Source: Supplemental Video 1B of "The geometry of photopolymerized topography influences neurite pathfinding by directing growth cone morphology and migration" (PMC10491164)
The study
The authors use light-cured methacrylate surfaces with sloped-edged channels, 20 µm wide and 2, 4 or 8 µm deep, that run straight or zigzag at set angles. They grow mouse spiral ganglion and dorsal root ganglion neurons on them to study how neurites respond to turns.

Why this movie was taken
It is part of the live imaging of growth cones in channels of different depth. Dorsal root ganglion neurons from neonatal (p3-5) Pirt-GCaMP3 mice were replated and grown about 18 h on the surface. They express the calcium indicator GCaMP3, shown in greyscale, which makes the neurites visible. Single panel. The channel should be 4 µm deep; its angle is given as 90° in the video caption but 120° in the matching figure legend. The printed clock runs from 00:00 to 58:40 min, about 20 s per frame (the methods state 15 s). Scale bar 20 µm.

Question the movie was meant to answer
How does a growth cone behave over time when it meets the edge and turn of a channel of this depth?

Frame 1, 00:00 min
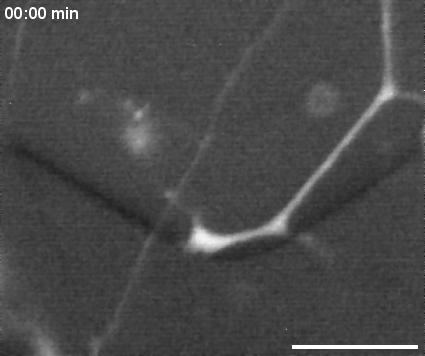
A sensory neuron from a dorsal root ganglion is extending a neurite that ends in a growth cone, its motile sensing and steering tip. In growth cones generally, actin drives filopodia and lamellipodia outward, adhesions couple actin's rearward flow to the substrate, and microtubules then enter the favoured side and fix the new direction. A sloped edge can bias this by changing where protrusions find footing and how far stiff microtubules must bend. The experiment asks whether the tip follows the edge through a turn, stalls or climbs out.

The growth cone now sits at the turn, where two dark edge lines meet at roughly 120°, closer to the figure legend than to the caption's 90°. It is compact and bright, with one short protrusion pointing off the edge line. Behind it, the neurite runs taut and straight from a branch point, bends on reaching the edge and follows it to the corner, so it is probably under tension and anchored at the bends. A thinner neurite crosses the edge line nearby, so this edge is not an absolute barrier. GCaMP3 brightness mixes calcium level with the thickness and amount of indicator, so the bright tip alone does not show raised calcium.

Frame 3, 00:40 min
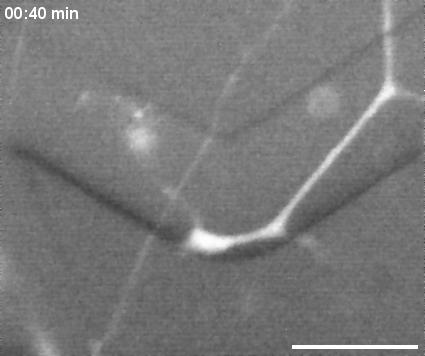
The growth cone is holding its place at the turn while reshaping. Its tip makes no clear net advance in 40 s, but its body goes from angular to smoother and slightly longer along the edge, and the stubby protrusion becomes less prominent. This probably reflects actin-based protrusion and withdrawal around a stable adhesion. The unmoved bend and straight shaft behind it fit continued anchorage under tension.

That protrusion now looks like the base of a longer filopodium-like process, seen faintly reaching toward the thin neurite that crosses the edge. It may be probing that neighbour, so contact with another neurite could compete with the edge as a cue, though touching is not proven.

A second, parallel edge line is now visible, and the neurite's shaft crosses it before reaching the turn, so the neuron has already passed one edge. The whole background brightened too, so the brighter cone cannot be read as a calcium rise.

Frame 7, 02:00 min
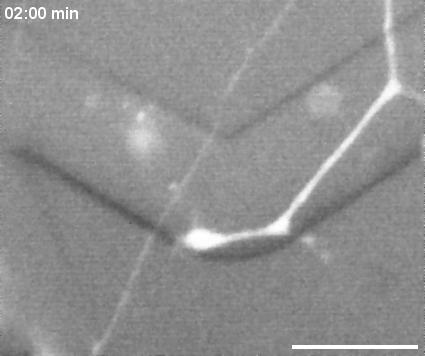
The growth cone is still parked at the turn, and it is contracting and consolidating more than advancing. Over 80 s its leading end gains less than about 1 µm, while its body becomes rounder and its neck thins. The process toward the neighbouring neurite fades to a faint stub, so that probe was probably withdrawn, though a slight focus change could also hide it. The small bright spot it seemed to reach stays beside the neighbour, so it may belong to that neurite.

The neurite between cone and bend loses its sag and now spans the inside of the corner as a nearly straight chord, probably because actomyosin tension is taking up slack between two adhesions. The bend also widens into a sharper triangle, as expected where a pulled neurite is held at an adhesion. Its corner points toward small spots just across the edge, possibly a thin side process, but no continuous link is visible.

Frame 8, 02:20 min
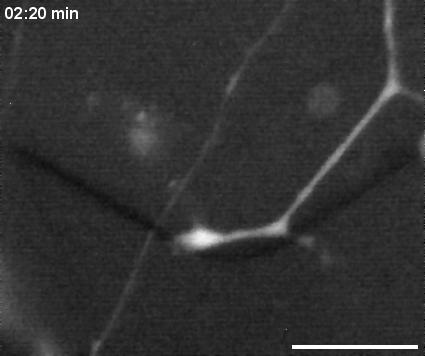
The growth cone keeps its bright core at the turn, while a thin, dim fringe now shows about 1 to 1.5 µm ahead of it along the edge, with a small point angled across the line. This is probably a flat, actin-rich front exploring beyond the thicker, microtubule-bearing centre. The whole image darkened at this step, so some of this fringe may have been hidden by the earlier bright background, and it is not yet proof of advance. The short protrusion toward the neighbour still has a broad base, so my earlier reading of a rounded, consolidating cone was probably too strong.

The small spot beside the neighbouring neurite now appears joined to it by a short stalk, which supports its being that neurite's own side process. The cone is clearly brighter than its shaft, but its greater thickness could explain this without raised calcium. The bend and taut neurite have not moved, so the anchorage holds.

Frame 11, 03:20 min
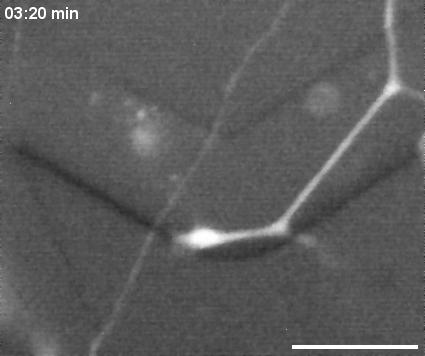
The growth cone is still stalled at the turn, and over this minute it gives up its sideways probe. The stubby protrusion toward the neighbouring neurite shrinks step by step until the body is a smooth spindle tapering into its neck. This partly restores my earlier consolidation reading, probably through local actin withdrawal, although the brightening background makes its faintest parts harder to see.

The dim front along the edge persists against that brighter background without advancing, so the cone probably keeps a thin leading margin that has not yet gained enough traction to pull the core forward.

Behind it, the bend and straight shaft stay fixed, so the anchorage holds. The spot across the edge now looks elongated, with a faint tail in line with the bend, slightly strengthening the case for a side process there. The parallel edge is visible again, about 19 µm away, and the neurite branches between the two edges. This strip is rounded at its outer turn and sharp at its inner one, as the channels in this study's other recordings are, so it is most likely the channel floor. The cone then rests against the channel's outer wall, with the raised flat surface beyond it.

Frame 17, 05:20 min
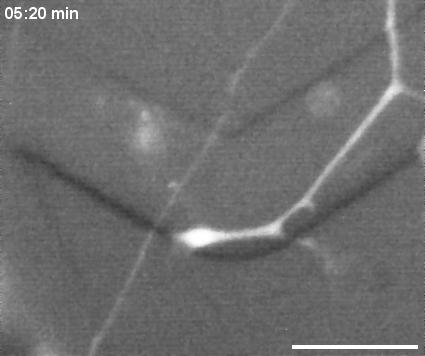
The growth cone remains stalled at the turn, but the neurite behind it is now remodelling. A swelling appears on the once-straight shaft by 04:00, becomes a second bend about 6 µm behind the first, and by 05:20 carries a short, hooked side process pointing toward the edge. Local actin assembly probably built this protrusion, whose new adhesion could be pulling the shaft sideways. The first bend slides about 1 µm toward the cone, so the firm anchorage I described is at least partly giving way.

At 03:40 the cone, shaft and process across the edge brighten together in one frame, without a matching rise in the background or neighbouring neurite. This suggests a brief calcium rise reported by GCaMP3, though a single frame cannot prove it. The shared flash strengthens the case that the process, now showing a curved tail, belongs to this neuron. The swelling follows the flash, but one such sequence does not show that calcium triggered it.

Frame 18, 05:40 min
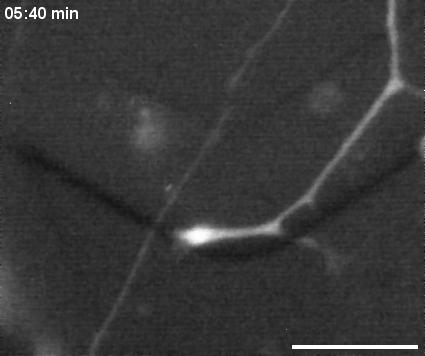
The growth cone stays stalled at the turn, and the clearest remodelling is still in the neurite behind it. The newer bend shifts by slightly under 1 µm toward the tip of its hooked side process and sharpens into a pointed junction, while the process's free part shortens and its tip stays almost in place. That is what would happen if the tip had adhered and tension were drawing the shaft toward it, which modestly supports the sideways pull suggested earlier. The first bend has not slid further, so its slip may have been brief.

The curved process across the edge persists with a broadened, possibly forked end, which could be a small exploratory tip. On the neighbouring neurite, the small side process changes angle and its stalk is no longer clear, so it too is probably motile.

The whole field dims together, so the smaller-looking bright core shows neither retraction nor a calcium fall.

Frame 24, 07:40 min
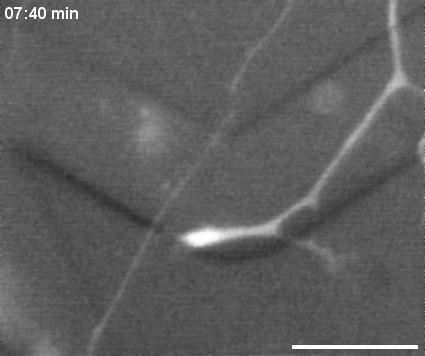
The growth cone is still stalled at the turn, and its thick core is now redistributing backward. Over 2 min the rounded core becomes a longer spindle that tapers toward the turn and broadens into its neck. The pointed front gains no ground and may have withdrawn by up to 1 µm, so cytoplasm is probably settling behind a margin with little traction. The dim fringe ahead is no longer clear, though the brighter background could hide it.

The hooked process at the newer bend shortens into a broad, stubby foot while the bend barely moves. This fits a shaft drawn onto a side adhesion, with tension and anchorage now roughly balanced. Across the edge, the other process stays motile, briefly forking before ending in a narrower, curved tip.

The two edges turn together, rounded on the outside and sharp on the inside, so the cone occupies the outer corner of the channel, where it must either turn along the wall or climb it. The whole field brightens, so no calcium rise can be inferred.

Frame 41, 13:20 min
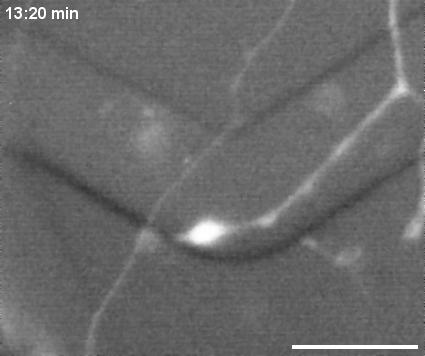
The growth cone stays at the turn, but the side anchorage behind it is failing. After 11:20 the newer bend shifts about 2 µm along the shaft toward the cone and flattens, while the bend nearest the cone moves about 1 µm off the wall, leaving a straighter shaft. Tension probably peeled weak adhesions off, so the balance I described did not last. The neck thins as the core rounds up, suggesting cytoplasm gathering in the cone.

At 10:40 the cone and shaft brighten strongly, with little change in the background, and recover by 11:20. This second flash strengthens the case for brief calcium rises reported by GCaMP3. A patch lights up in the same frame where the neighbouring neurite crosses the edge. It dims with the cone, then grows steadily brighter through 13:20. Its shared flash makes it more likely to be the cone's own thin front, building up beside that neurite, than a swelling of the neighbour, though no link is visible yet.

The process across the edge extends to a looped tip, so the side probe is still exploring. Meanwhile, another growth-cone-like tip travels past the edge beside the branch point, possibly on this neuron's other branch, so stalling is not universal here.

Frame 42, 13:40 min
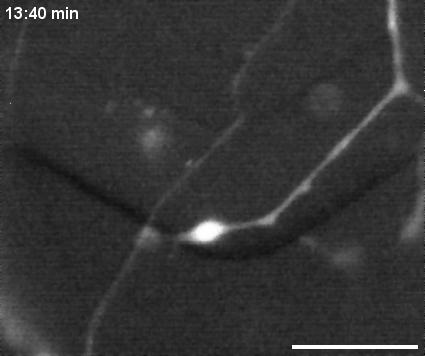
The growth cone has not advanced in these 20 s. Its rounded core and pointed front hold position at the turn, and the neck remains a thin, taut strand. The shaft behind is also nearly still, but a sharper focus now shows a small triangular foot at the newer bend, while the bend nearest the cone still has a pointed corner. The side anchorage I described as failing was therefore probably only partly released, with small adhesions still holding the shaft.

As cone and shaft sharpen, the looped process across the edge and the other growth-cone-like tip blur. They probably lie at a different height, which fits a side probe that has crossed the slope, so its weaker outline is not evidence of retraction.

The patch on the neighbouring neurite persists, with perhaps a faint strand toward the cone's front, but contact remains unproven. The whole field dims, so calcium cannot be judged here.

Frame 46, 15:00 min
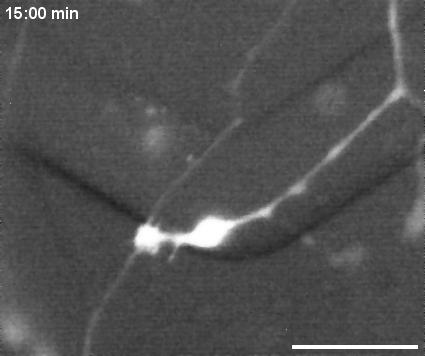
The growth cone is firing brief calcium transients, and these reveal that its front reaches farther than I had described. GCaMP3 in the cone flares at 14:20, falls back by 14:40 and flares again at 15:00, while the neighbouring neurite stays nearly unchanged, so illumination or focus alone cannot explain it. The patch where that neurite crosses the edge flares with the cone, joined to the core by a continuous strand that bears a short, filopodium-like process.

The patch is therefore most likely this neuron's own leading tip, about 9 µm beyond the core. My "stalled" reading fits the thick core, but probably missed a thin front that had already passed over the channel's outer edge. It overlaps the neighbour and may be adhering there. In other neurons, growth-cone calcium transients are commonest when advance pauses [PMC4061854]; whether they slow it here is unknown.

Behind the core, the bend nearest the cone moves about 1.5 µm off the wall and the newer bend slides about 1 µm toward the cone, so tension is probably releasing the side adhesions again.

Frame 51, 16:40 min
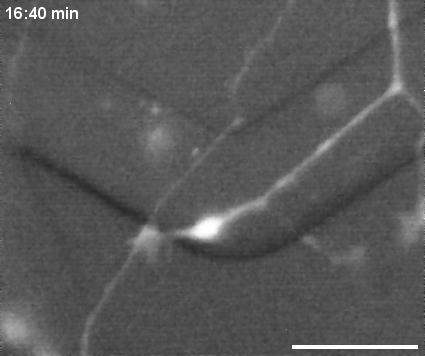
The growth cone's calcium transient ends within one frame interval. GCaMP3 stays high from 15:00 to 15:20, then falls by 15:40 in the core, strand and leading tip together and stays low through 16:40, while the neighbouring neurite hardly changes. Calcium has probably been pumped out or taken into stores. The leading tip stays visible over the neighbour as a dim fan with a faint skirt, joined to the core by a thin strand. It looks like a flat, spread growth-cone front, which supports placing the true tip there, but it gains no ground. The strand's side filopodium is no longer visible, perhaps only because it is dimmer.

Behind the core, the newer bend loses its pointed foot as the flare ends, and the shaft between the branch point and the bend nearest the cone straightens. That nearer bend moves a further 1 to 2 µm off the wall, as expected if taut shaft is peeling from its side adhesions. The transient may have helped weaken them, but the bends were already slipping, so their timing does not show cause.

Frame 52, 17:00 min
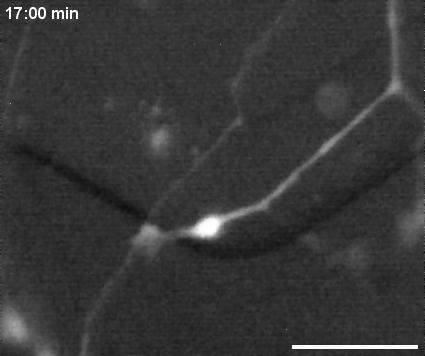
The growth cone does not advance in these 20 s. Its core stays at the turn and the leading tip stays spread over the neighbouring neurite. The strand between them now stands out more continuously and looks broader near the tip, although the whole field dims. This strengthens the case that core and tip are one structure. Cytoplasm may be entering the strand, but a focus shift could produce the same look, and no new calcium transient can be inferred.

Behind the core, the bend nearest the cone still turns sharply with a small pointed foot, while the newer bend farther back stays flattened into straight shaft. The neuron has therefore probably lost its farther side adhesion but still holds the nearer one under tension.

The neighbouring neurite's two segments are now joined by a short, kinked stretch at the parallel edge. They are probably one neurite that changes direction as it crosses the slope. The side process across the edge blurs again, which is not evidence of retraction.

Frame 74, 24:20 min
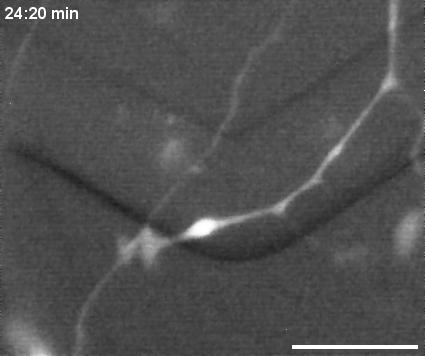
The growth cone's leading tip is actively exploring while its core stays almost in place. The tip spreads from a compact patch into separate lobes, one angled away from the edge and one reaching about 2.5 µm farther along the neighbouring neurite. Both lie just beyond the edge line, so the tip is probably crossing at the turn, with the neighbour as a possible guide, rather than following the edge's next arm. The core creeps only about 1 µm toward it.

Behind the core, a faint thread briefly joins the bend to the process across the edge, strong evidence that this process belongs to this neuron. The bend then slides about 2.5 µm away from the core, and the shaft bows toward the edge, gaining a second small foot. Side adhesions are therefore probably re-forming and pulling on the shaft, so the release I described was temporary. The thread later fades, through retraction or defocus.

The neighbour's kink smooths out, probably as a local anchor slips under tension.

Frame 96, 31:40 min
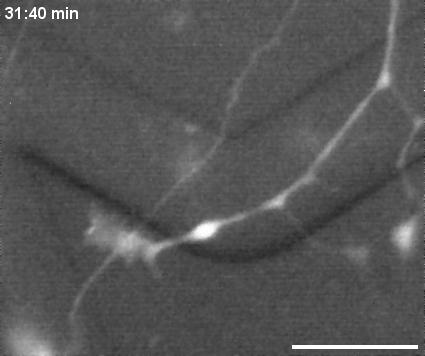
The growth cone's leading tip has turned and is now growing along the edge's next arm. Its lobes merge into a broad, ragged fan that leaves the neighbouring neurite and gains roughly 5 to 6 µm beside the edge line, mostly by 29:20, then broadens with little further advance. My earlier reading that it would follow the neighbour was therefore wrong: the tip crossed the line at the corner but now tracks it from the far side. Actin-based spreading is probably winning traction on that side.

The lobe pointing away from the edge narrows to a small foot with a thin process, making a bend where the neurite turns. This suggests the losing protrusion is being withdrawn, leaving an anchor. The bright core barely moves while the front advances, so it is probably a swelling on the shaft rather than the growth cone's working centre.

Behind it, the thread toward the process across the edge is visible again, so its earlier fading was not permanent loss. The neuron's other branch pulls from a bow into two straight segments, probably under tension around a new adhesion.

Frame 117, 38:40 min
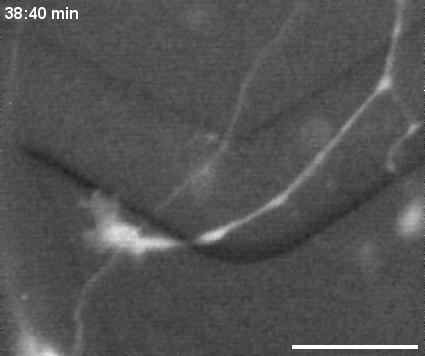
The growth cone is now filling the front it built across the turn, as in the engorgement step known from other growth cones, where cytoplasm, organelles and microtubules enter an actin-rich margin. Between flares, total GCaMP3 signal beyond the edge rises about 1.7-fold while that of the old core halves, and the core shrinks from a round swelling to a slim spindle. This opposite change supports forward transport of cytoplasm from a shaft swelling. The leading margin gains at most 1 to 2 µm and narrows along the edge, so filling outpaces advance. The dark gap at the edge line is probably optical, not a break.

GCaMP3 also flares for a single frame at 35:20, in the cone alone, and far more strongly at 38:00, in cone, old core and shaft together, while the neighbouring neurite stays flat. These are probably calcium transients in a cone that is filling but barely advancing.

The foot pointing away from the edge shortens and slides about 1.5 to 2 µm toward the front as its bend straightens, so it dragged rather than anchored firmly. The cone's body still overlies the neighbouring neurite, so only its front had left it.

Behind, the shaft smooths as its foot and side thread fade, consistent with released adhesion. The other branch loses its visible link across the edge and ends in a hook, probably through retraction, though defocus could hide a thin continuation.

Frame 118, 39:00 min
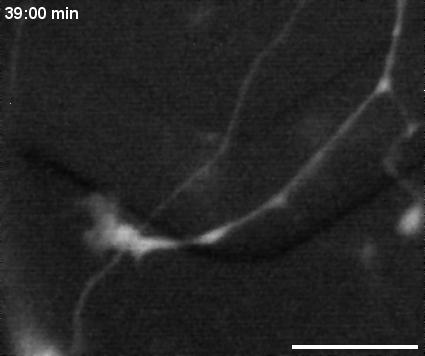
The growth cone holds its position beyond the turn in these 20 s, with no clear advance of its front and no further shrinkage of the spindle behind it. A thin strand now bridges the dark gap at the edge line, joining spindle and cone. This supports the gap being optical and gives the proposed forward transport a continuous path. The front's finer projections blur as other parts sharpen, so their loss is not evidence of withdrawal, and because the whole field dims, calcium cannot be judged.

Behind the spindle, the shaft again shows a small pointed foot at its bend, and the other branch's hook continues as a faint thread across the edge to the bright tip beyond. My earlier readings of a released adhesion and a retracted link were therefore probably wrong; defocus had likely hidden both. The neuron still seems to hold a side adhesion and keeps a second branch across the slope.

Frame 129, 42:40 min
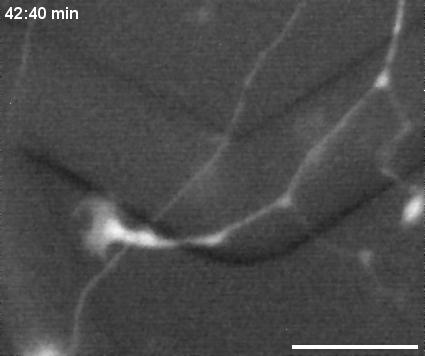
The growth cone is redistributing what it has gathered beyond the turn, and its front is spreading. Its two bright masses merge into one body and its thickest part shifts roughly 1.5 µm forward, while the spindle behind thins a little further. Its total GCaMP3 signal hardly rises, so filling has slowed and material is mostly moving within the cone. The small foot at the cone's base is absorbed, while the margin opens into two arms: a curved one gaining about 2 µm near the next edge arm, and a shorter one along the neighbouring neurite. The cone is probably testing both cues again, so its choice of the edge may not be final.

At 41:00 GCaMP3 flares for one frame in the branch point and the shaft behind the cone, but not in the cone itself. A calcium transient can therefore probably be confined to the shaft.

Behind the cone, a thin thread reappears by 40:20, linking the bend to the process across the edge, so this side process never detached. The bend sharpens around the thread and a second, opposite bend forms nearer the branch point, where the shaft had been straight. The side process is probably pulling the shaft toward the edge while another adhesion holds it back.

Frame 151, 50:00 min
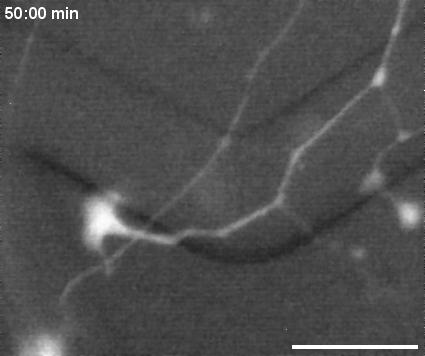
The growth cone is consolidating rather than extending its margin. Its thick body moves about 4 µm forward into the margin and the neck behind it narrows into ordinary shaft, while the old core is reduced to a small corner. This probably reflects microtubules and cytoplasm settling into the cone. The curved arm withdraws, so the body catches up with a leading margin that gains little.

Calcium transients cluster in this interval, without matching changes in the background or neighbouring neurite. GCaMP3 stays high in the cone from 44:00 to 44:40, and the branch point and other branch join only the first frame. It then flares in the branch point and nearby shaft (45:20), in the shaft and side process (46:00), in the cone alone (46:20) and in the other branch (48:00). Each region falls back between frames, so these look like separate local events, although 20 s sampling could miss a travelling wave. The 46:00 flare lights the shaft and side process continuously, confirming that they are one neuron. The arm disappears around these transients, but their timing does not prove cause.

The short arm reaches the neighbouring neurite and keeps a small foot there. The neighbour's farther segment bends away; contact may be pulling on it, though its own tension could do so.

Behind, both shaft bends sharpen and the side thread persists, so side adhesions still bear tension. The other branch forms a swelling at the edge, perhaps from cytoplasm gathering there.

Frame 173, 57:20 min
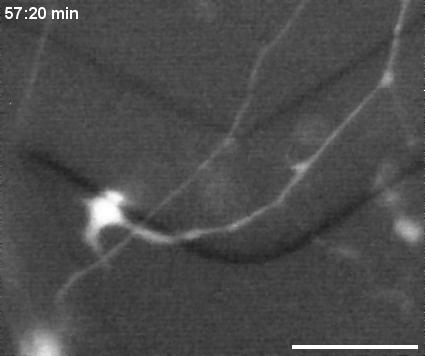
The growth cone is still consolidating without advancing, and it now shifts weight away from the neighbouring neurite. Its body rises about 1.5 µm toward the edge line, where a second bright lobe forms from about 55:00, while the arm toward the neighbour thins into a curved strut and its foot fades. Actomyosin tension is probably pulling the body off a weakening contact, so the neighbour looks less likely to guide it.

Behind, the bend bearing the side thread opens out as the thread fades. The other bend sprouts a short process by 52:20, which shrinks to a foot by 57:20 as the bend eases about 2 µm back toward the channel's outer wall and the shaft partly straightens. New actin protrusion here evidently did not hold the shaft, and the lasting side tension I described is easing.

GCaMP3 flares in the cone alone at 50:40. It then flares in the other branch's tip at 52:20 to 52:40 and 53:20 to 54:00, together with that branch's swelling but without a similar rise in the shaft or cone, suggesting branch-local calcium rises. The branch then dims and its hooked link disappears, probably through thinning or retraction, though defocus remains possible. The tip moves about 2 µm farther beyond the edge.

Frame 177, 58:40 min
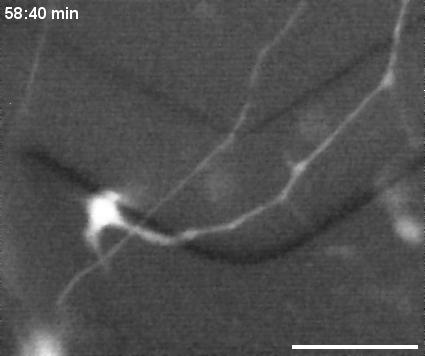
The growth cone ends the movie consolidated beside the edge line just past the turn, with no further advance in 80 s. Its upper lobe blends more smoothly into the body, while the thin strut now visibly meets the neighbouring neurite and a small foot shows beyond it. My reading that this contact was being lost was therefore too strong: a slender attachment probably remains.

Behind the cone, the bend toward the edge sharpens and shifts about 1 µm back toward the branch point, and a faint thread reappears there by 58:20. Side tension has probably resumed, or never fully eased. The opposite bend keeps a compact foot with a fine spike, so the shaft is pulled both ways.

Over the hour, this growth cone was neither blocked nor smoothly guided. It paused in the channel's outer corner, sent a thin front over the wall, spread along the next arm from outside, filled with cytoplasm, then stalled. Its body ends outside the line, so it has most likely left the channel while its shaft still lies within it. One cone cannot isolate the effect of depth or angle.

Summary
A sensory growth cone advances by extending an actin-rich margin, gaining traction through adhesions, then filling that margin with cytoplasm and microtubules. Here the bright core waited in the outer corner of the channel while its shaft shifted between side adhesions under tension (00:00–14:00). GCaMP3 flares at 14:20 and 15:00–15:20 revealed a thin front already about 9 µm ahead, over the channel's outer edge, where a neighbouring neurite crosses. The front split into lobes by 24:20, then a broad fan grew 5–6 µm beside the edge's next arm, mostly by 29:20, on the outside. From 31:40 to 38:40 the old core's signal halved while the cone's rose about 1.7-fold, consistent with forward transport of cytoplasm; the body then moved about 4 µm into its margin by 50:00. The cone consolidated beside the edge line, with a slender strut to the neighbour (58:40). Its thick body ended roughly 17 to 18 µm from the original core. Behind it, bends and side processes kept forming, slipping and re-forming, so the shaft remained mechanically active. Actin, microtubules and adhesions were not labelled; their roles are inferred.

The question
Largely answered for this one cone: it paused at the turn, then most likely climbed out. Its core stayed in the corner while a thin front crossed the outer edge (15:00), lobes explored different directions (24:20), and the front spread along the next arm outside the channel (31:40–38:40). It then stalled beside that line (50:00–58:40). The strip between the edges is about 19 µm wide, rounded outside and sharp inside, like the channels in the study's other recordings, and the movie most likely to be this one is captioned as an exit. Height itself is not measured, so the body could still rest partly on the slope. The edge therefore slows and redirects without confining. That fits related work on 4 µm channels, where untreated sensory growth cones turned, stalled or exited in similar proportions [PMC11376539]. The neighbouring neurite is a competing cue, and one cone cannot show what depth or angle contributes.

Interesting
1. GCaMP3 flares repeatedly, and often locally: in cone and shaft (03:40, 10:40, 14:20, 38:00), mainly core and front (15:00–15:20), mainly the cone (35:20, 44:00–44:40, 46:20, 50:40), branch point or shaft without cone (41:00, 45:20, 46:00), and the other branch (48:00, 52:20–54:00). Each compartment may regulate its own pausing or adhesion. I am fairly sure of the transients, unsure of any role. Test with faster imaging beside a calcium-insensitive marker, then calcium buffering or channel block, scoring turns and exits.

2. The shaft sprouts feet and a side process that seem to pull it into bends (05:20, 42:40, 58:40). Shaft adhesions may share the load at turns. Moderately sure; defocus hid some links. Test with labelled actin and paxillin, myosin II inhibition and laser cutting of side processes.

3. The front meets a neighbouring neurite just outside the wall, then mostly leaves it, keeping a strut while that neurite bends (50:00–58:40). Contact may help a cone climb out, compete with topography and transmit force. Overlap is clear, adhesion is not. Test with sparse cultures, adhesion-molecule blocking and three-dimensional imaging of two differently labelled neurons.

